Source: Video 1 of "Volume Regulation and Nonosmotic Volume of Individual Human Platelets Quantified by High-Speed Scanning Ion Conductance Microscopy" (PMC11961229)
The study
The authors use high-speed scanning ion conductance microscopy (HS-SICM), in which an electrolyte-filled nanopipette senses the surface through an ion current without touching it, to map the height of single living human platelets over time and measure their volume when the osmolarity of the medium changes.

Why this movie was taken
It is the example recording of one washed, adherent, spread platelet, apparently without added agonist, in buffer at room temperature. At 5:00 min on the printed clock the isotonic buffer (295 mOsmol/L) is exchanged for buffer containing 40% water (177 mOsmol/L) while scanning continues. There is no fluorescent label: colour is height in nm (colour bar at right; blue is lowest, at or near the dish surface, then black, brown and white with increasing height). Images are about 40 × 40 pixels, about 7 s per frame; substrate around the cell is only sparsely rescanned, at random pixels. Clock 00:00 to 43:47 min. Scale bar 5 µm.

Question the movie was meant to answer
Do the height and outline of a single platelet change after the buffer exchange, and if so, how and over what time?

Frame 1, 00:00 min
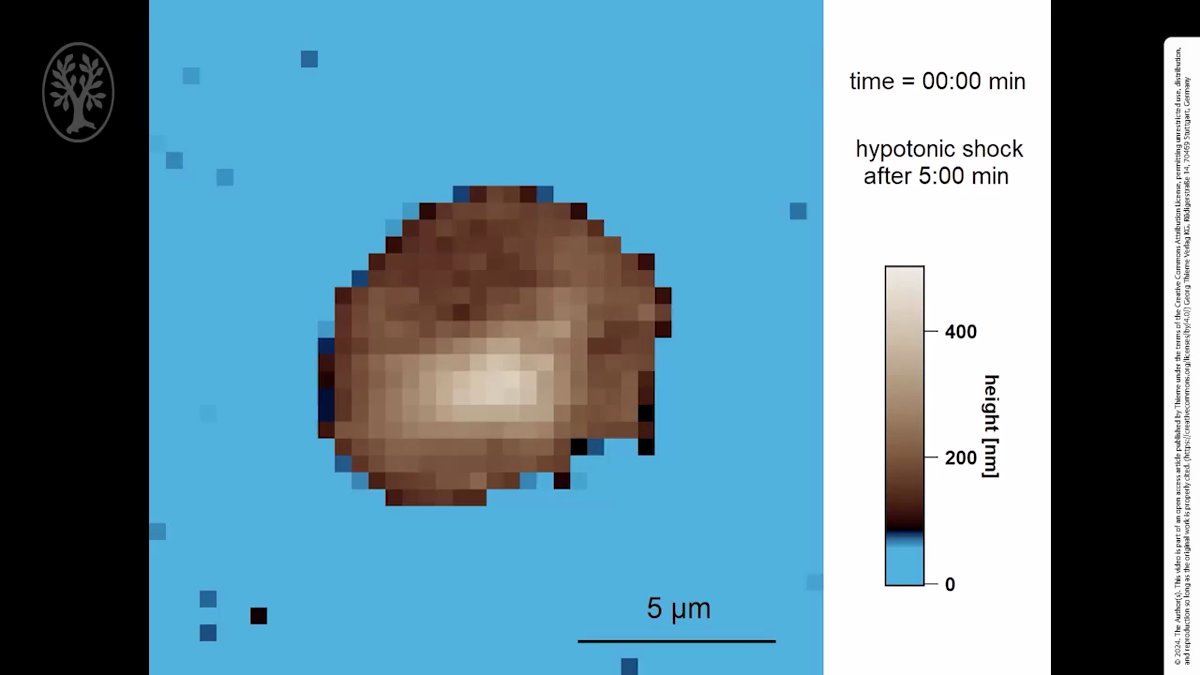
A platelet is a small, anucleate fragment of a megakaryocyte: a plasma membrane over an actin cortex, with granules, mitochondria, a marginal microtubule band and the membrane invaginations of the open canalicular system. On a surface, integrins anchor it while actin assembly flattens it into a thin sheet, and organelles typically gather in a thicker central region.

This platelet is already in that spread state, still in isotonic buffer. It covers about 8-9 µm, yet most of its lamella is only some 150-250 nm high. A single off-centre mound rises to roughly 420 nm, probably the packed granules and organelles, although height alone cannot identify them. The margin thins to about 100 nm and is mostly rounded, with a notch near one edge; one frame cannot tell whether that edge is still advancing.

Dilution to 177 mOsmol/L will draw water in. An ideal osmometer would expand its osmotically active volume about 1.7-fold, but adhesion and cortex may channel swelling into height rather than area. In vertebrate cells generally, swelling opens K⁺ pathways and LRRC8 anion channels, and the loss of K⁺, Cl⁻, organic solutes and water restores volume [PMC9399500]. The five minutes before exchange give this cell's own baseline.

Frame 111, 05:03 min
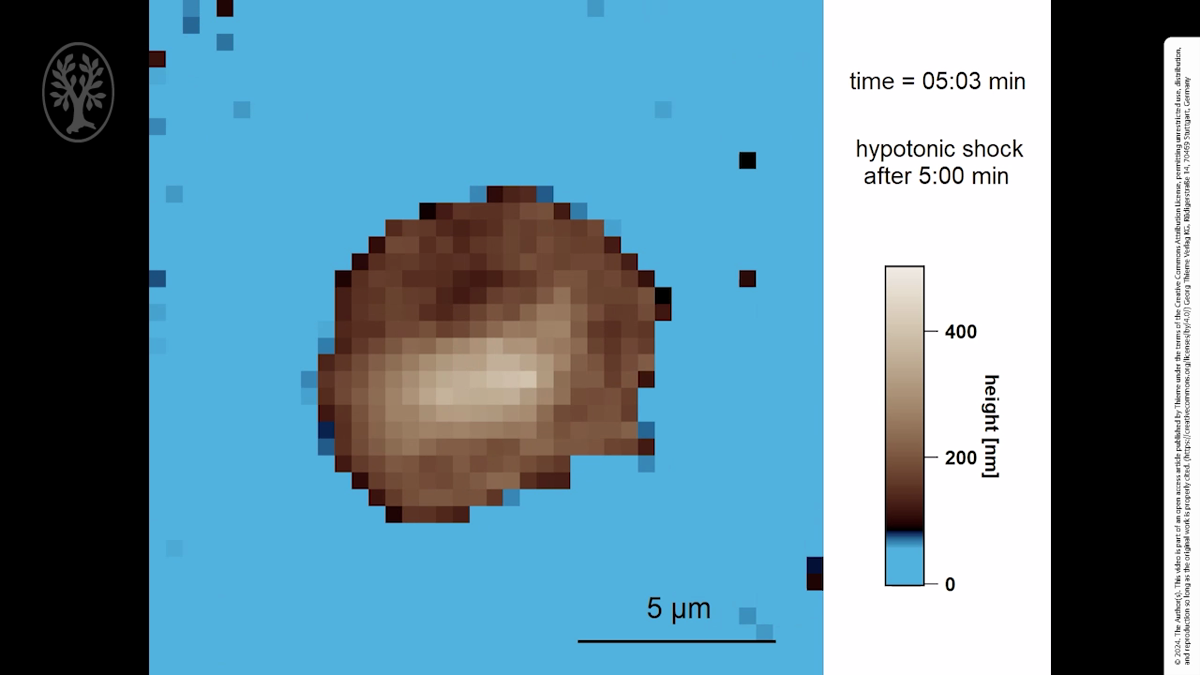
In isotonic buffer the platelet keeps its volume constant while its interior slowly settles. The central mound falls from about 420 to roughly 370-400 nm, mostly within the first two to three minutes. It also becomes a longer, lower ridge with a shoulder extending into the neighbouring lamella, while the thin sheet beside it dips slightly. Volume summed over the footprint stays at about 11.4 µm³ within 1-2%, so the mound is not losing water; its contents are being redistributed. Actomyosin and microtubules are probably still rearranging granules and other contents after spreading.

The footprint grows by about 3% in the same few minutes, as the margin moves out by up to 0.4 µm in places and the lamella beside the notch fills in slightly, then it steadies. The cell was therefore finishing its spreading, with adhesions that largely fix its outline.

The exchange is only 3 s old, less than one full scan, and no swelling is evident yet. The constant volume before it gives a firm baseline for any later rise.

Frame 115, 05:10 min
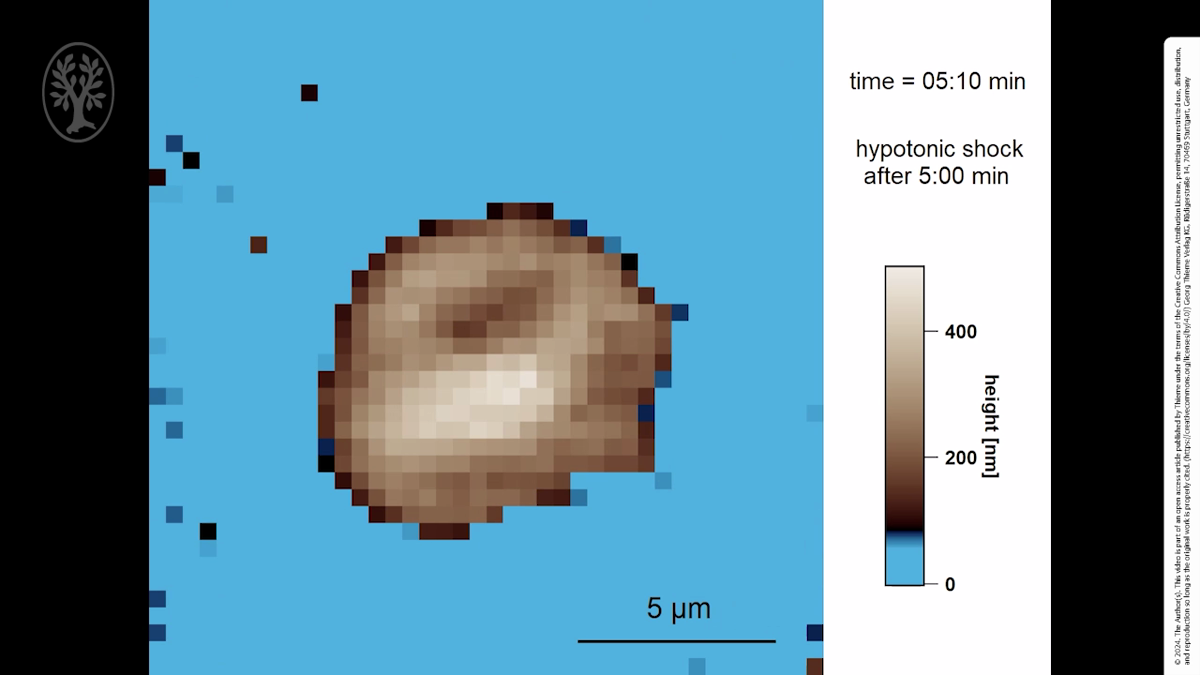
The platelet is now swelling, about 10 s after the exchange and within a single scan. Water follows the osmotic gradient into the cytoplasm, and the cell thickens instead of spreading. Much of the lamella climbs from about 150-200 to 250-300 nm, while the mound gains perhaps 70 nm and reaches roughly 450-470 nm, reversing its earlier settling. The outline and notch persist, with a one-pixel shift of the whole cell that is probably drift, so the adhesions appear to hold.

The gain is uneven. The thin sheet rises proportionally more than the mound, perhaps because packed organelles leave less osmotically active water there. A trough beside the mound and the lamella near the notch lag, possibly restrained by cortex or adhesions. Doming such a flat cell needs little extra membrane, which surface folds or the open canalicular system could supply. Diluted buffer also alters pipette current, but that alone should not produce this regional pattern.

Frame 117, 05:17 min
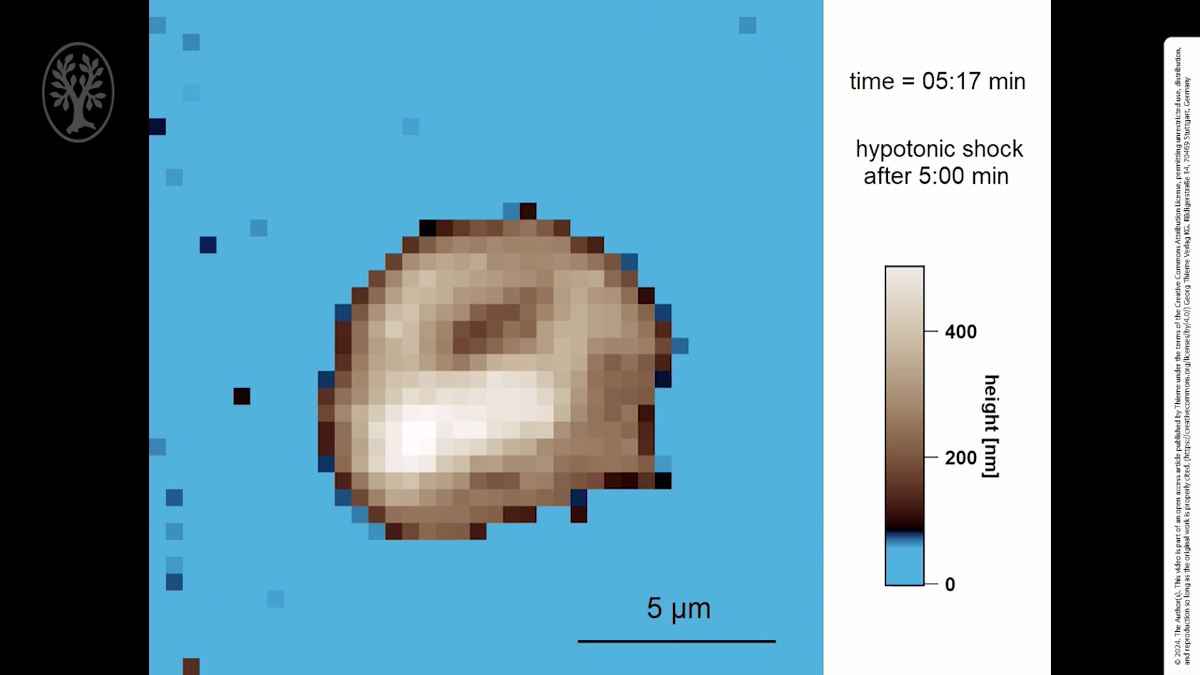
The platelet is still taking up water and now reaches its largest volume. Its ridge rises most steeply, especially at the end farthest from the notch, where about 350-400 nm becomes 500 nm or more, at the top of the scale; the wider sheet, with its larger area, still takes up at least as much of the added water. The summit shifts almost 3 µm along the ridge, yet the former peak does not sink. This is local inflation rather than contents sliding across, probably where the cortex yields most easily; swollen granules or canalicular spaces could contribute.

Much of the thin sheet gains a further 30-60 nm, while the trough stays near 170-200 nm and the notch-side lamella near 220-250 nm, which strengthens the case for local mechanical restraint. The mound's large gain weakens my earlier idea that packed organelles limit its swelling.

Summed over the footprint, volume is now at least 1.5 times its value before the exchange, a minimum because the summit is off the scale. That is close to the 1.7-fold expected of an ideal osmometer, so most of the cell's volume is osmotically active and little solute can have left yet. The margin holds within 0.4 µm or so once whole-cell drift is allowed for, so adhesions still direct swelling upward.

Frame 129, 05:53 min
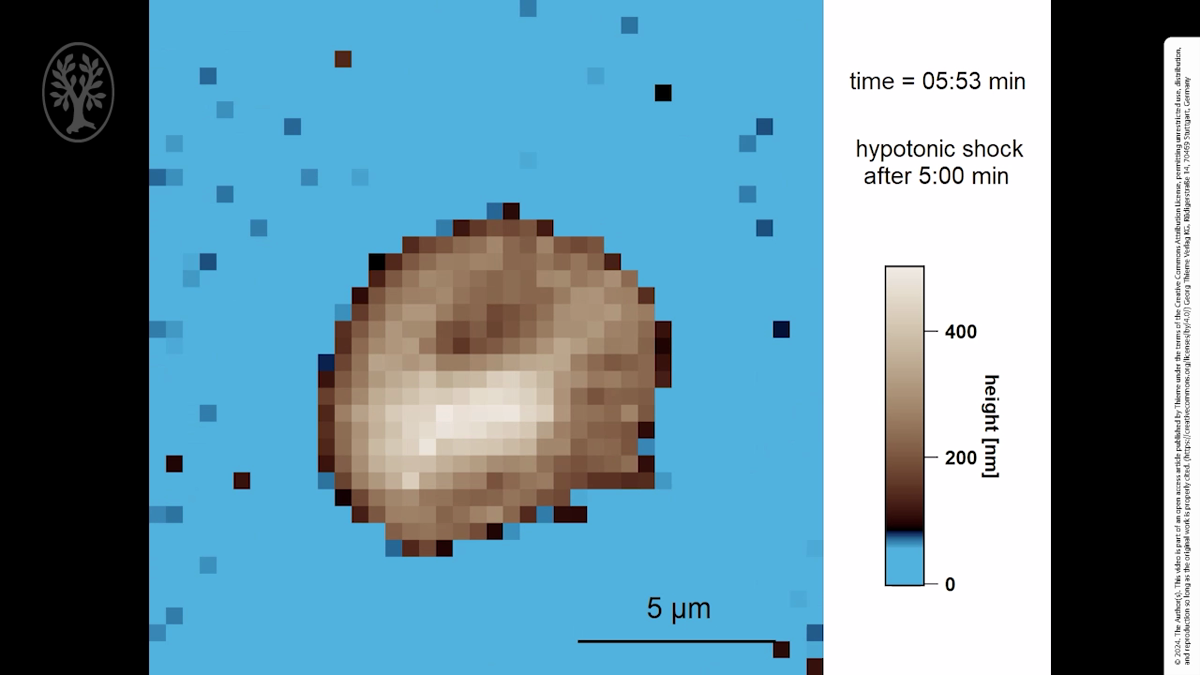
The platelet passes its swelling peak and begins to lose volume. The inflated end of the ridge stays at or above about 500 nm until roughly 25 s after the exchange, then falls to about 400-430 nm by 53 s. The summit returns to the ridge's other end, now about 450-480 nm. That quick reversal supports local, fluid-driven inflation there rather than moved organelles.

Much of the thin sheet also drops, from about 300-350 to 260-300 nm, while the trough and notch-side lamella change little. No region rises enough to receive the lost volume, and the margin moves by only about a pixel, so redistribution alone is unlikely. This is probably early regulatory volume decrease: K⁺ and Cl⁻ leave through swelling-activated pathways and water follows. Cortical contraction or emptying of canalicular spaces could contribute; height cannot identify the route. Recovery remains incomplete, as both sheet and ridge are still above their pre-exchange heights.

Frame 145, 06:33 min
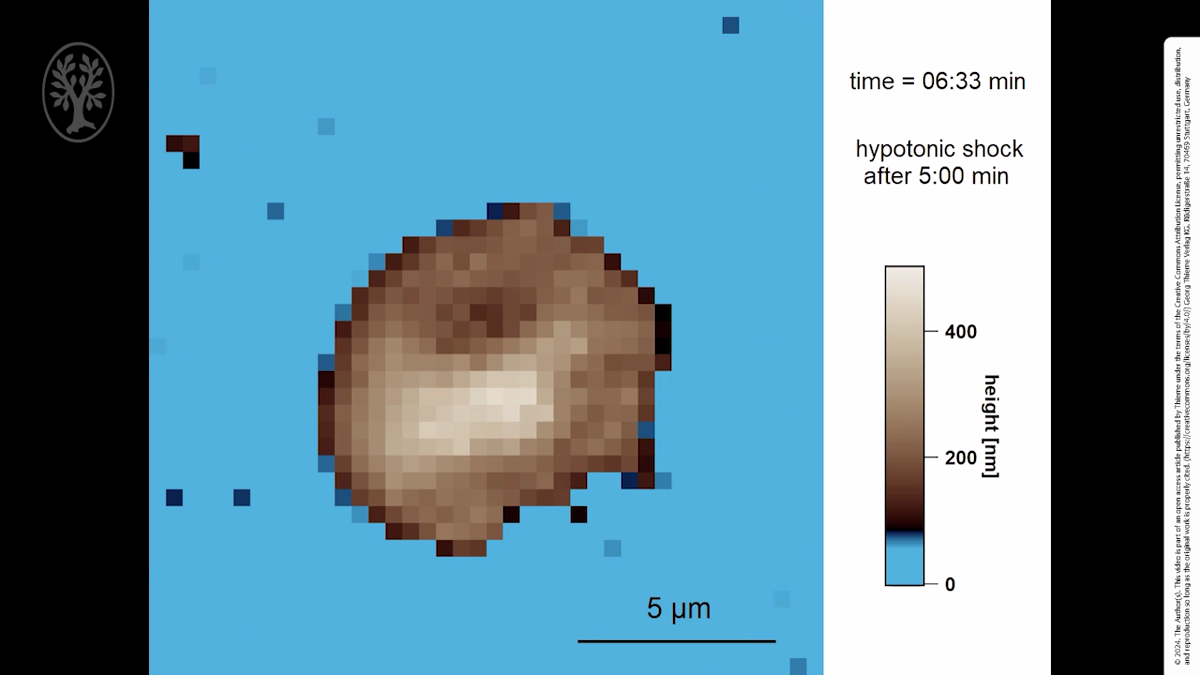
The platelet keeps losing volume, and because the bath is still dilute, it is probably also shedding osmotically active solute; otherwise it would stay swollen. The fall is gradual and broad rather than a sudden collapse, as expected for continuing K⁺ and Cl⁻ efflux, though height cannot show the ions. The ridge end farthest from the notch drops from about 400 to 300-330 nm, while the ridge's other end falls only to about 430-450 nm. Much of the thin sheet settles from about 260-300 to 210-250 nm, and the trough now joins in, reaching roughly 150-170 nm.

As the inflation drains, a narrow shoulder stands out again between mound and lamella, resembling the pre-exchange relief. The internal scaffold and organelle packing probably survived swelling.

Most of the margin holds, but the thin lip beside the notch withdraws by a pixel or two, perhaps slight local retraction or thinning. The notch-side lamella changes least. At 93 s, recovery is substantial but the mound and much of the sheet remain above baseline.

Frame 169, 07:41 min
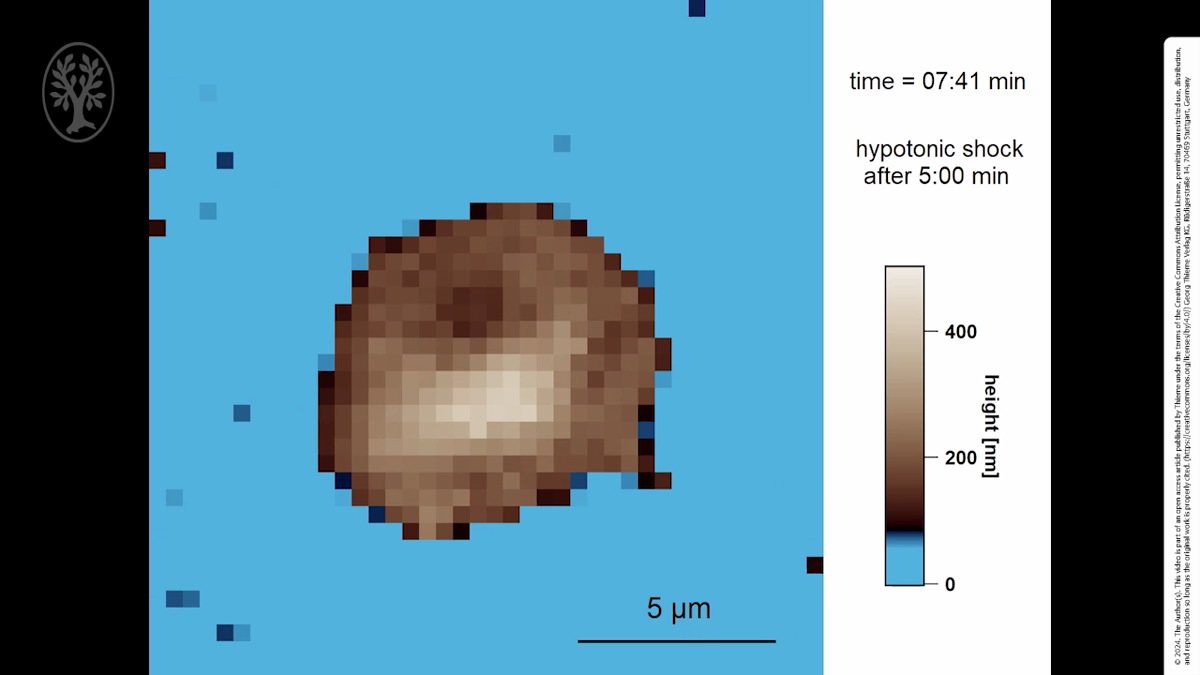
The platelet keeps shedding volume, but more slowly, as expected if solute efflux is easing while cell volume nears its set point. At 161 s after the exchange it is still about 10% larger than before it. The mound's summit has slipped only to about 400-430 nm, and the far end of the ridge to roughly 270-310 nm. The thin sheet settles to about 180-220 nm, and its trough widens and deepens to about 130-150 nm. The bath is still dilute, so this near-baseline volume strengthens the case for regulatory volume decrease.

The edge lobe beside the notch also raises a small knob, under 1 µm wide. It grows from about 06:47, exceeds 400 nm at 07:07, peaks near 460 nm at 07:14, then sinks to about 270 nm by 07:41. Its gradual rise and fall over several scans suggests a transient bleb or ruffle; a loosely attached vesicle is possible. The margin otherwise largely holds; the lobe's tip ends slightly farther in, but the whole cell drifts the same way, so retraction is not established.

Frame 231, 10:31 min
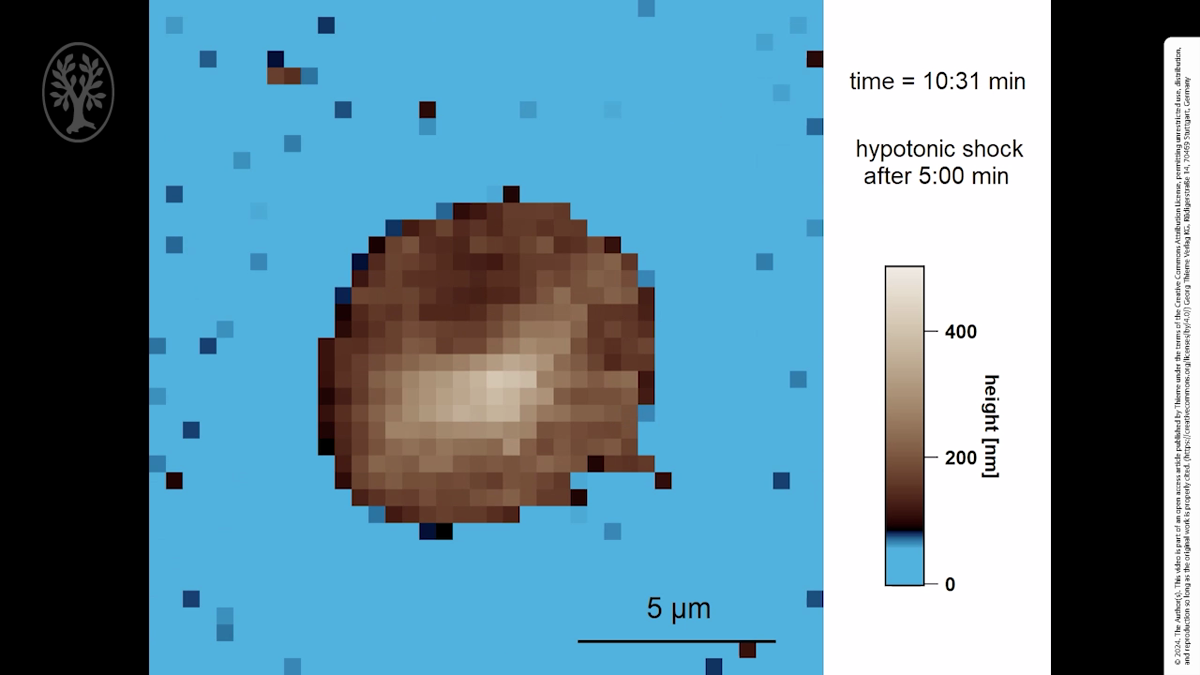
The platelet completes its volume recovery. Five and a half minutes after the exchange, its summed volume is back within about 1% of the value before it. The mound has eased from about 400-430 to 370-400 nm, the ridge's far end to roughly 240-290 nm, and much of the sheet to 150-190 nm. The bath is still dilute, so the cell has probably lost enough K⁺, Cl⁻ and other solute to balance it at its original volume. The slow, shrinking change suggests efflux is winding down. Volume was steady before the exchange, so earlier settling of the mound cannot account for this loss.

The trough broadens toward the free margin at about 130-150 nm. Single low readings appear there in a few scans and are gone in the next; they are too brief to show a canalicular opening, and measurement scatter could produce them.

The edge knob flattens into the lamella by 08:35, which favours a resorbed bleb or ruffle over a lasting attached vesicle. Its lobe's rim ends about 0.4 µm farther in, mostly because the whole cell drifts back by a similar amount; the notch and most adhesions hold.

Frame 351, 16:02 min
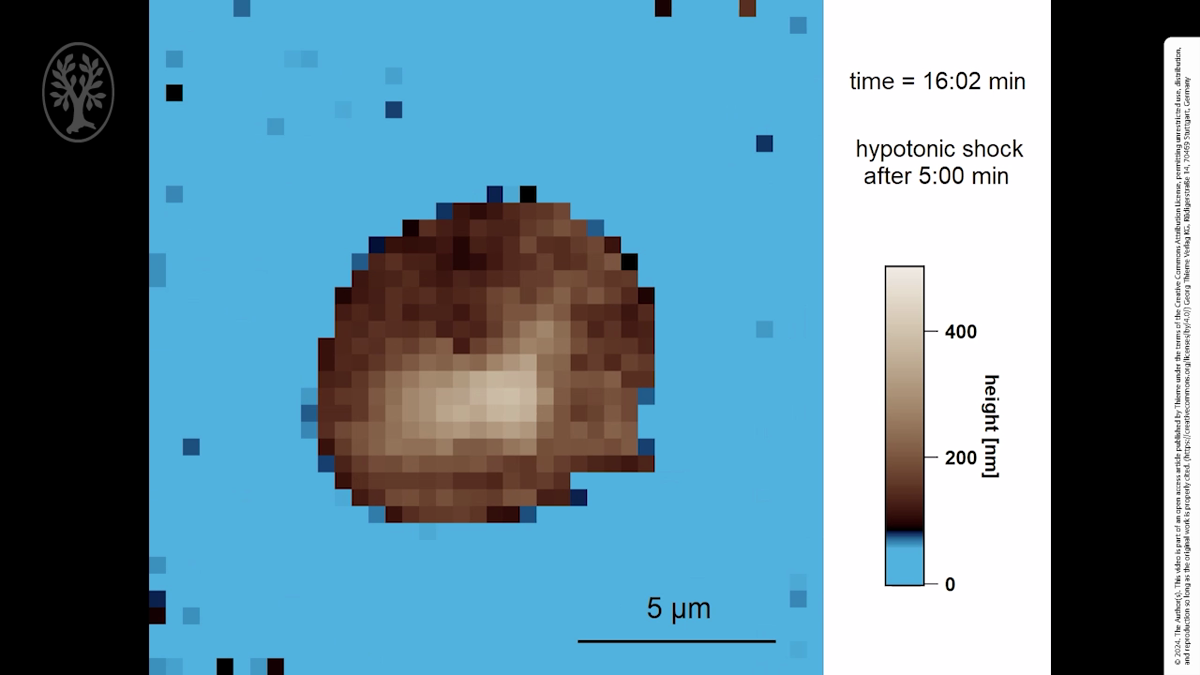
The platelet does not stop at its original volume: it keeps losing water slowly, and its volume now lies about 6-7% below the value before the exchange, although the bath is still dilute. Over five and a half minutes the sheet on the side away from the notch thins gradually from about 150-190 to 110-150 nm, with its trough near 90-120 nm, and the mound's summit also eases by some 20-25 nm. The sheet gives up most of the lost volume.

A shift of cytoplasm between regions would conserve volume, so it cannot be the whole explanation. Solute loss that overshoots its target, slowly followed by water, fits better; cortical flattening may decide why the sheet thins proportionally more than the organelle-rich mound. A slow error in measured height is hard to exclude, but the unequal thinning argues against a simple offset.

The outline and notch hold within about 0.4 µm and the footprint stays near 58 µm², so the sheet is not thinning by spreading wider. The thin lip beside the notch persists. Scattered low readings in the trough do not last from scan to scan, so they give no good evidence for a canalicular opening.

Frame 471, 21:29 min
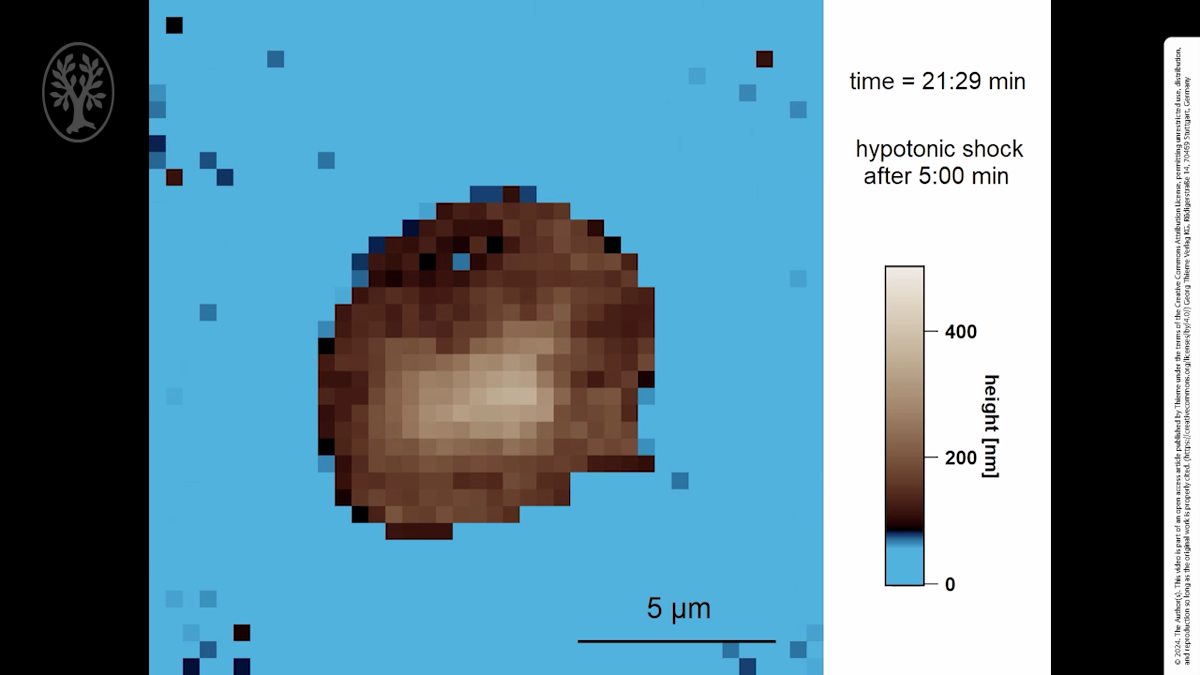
The platelet goes on shrinking slowly in the still dilute bath, losing a further 3% or so, to about 9-10% below its volume before the exchange. The loss is now shared: the mound's summit eases from about 370 to 350 nm, and most of the surrounding sheet drops by 10-30 nm. Only a patch about 1 µm across beside the mound rises, by 15-30 nm, probably a small local movement of cytoplasm or cortex within an overall decline. Slow continuing solute loss would explain the decline; height cannot show the ions.

Farther out, on the side away from the notch, a band near the margin thins to about 90-120 nm. Isolated low readings near 70 nm appear in it, for example at 20:07 and 21:29. Successive scans of the same spot vary by about 13 nm over the whole cell, so such readings are expected in a sheet this thin and do not show a gap or a canalicular opening.

The outline and notch hold, apart from a flickering thin lip at the mound-side edge, so adhesions still fix the footprint and no second phase of swelling appears.

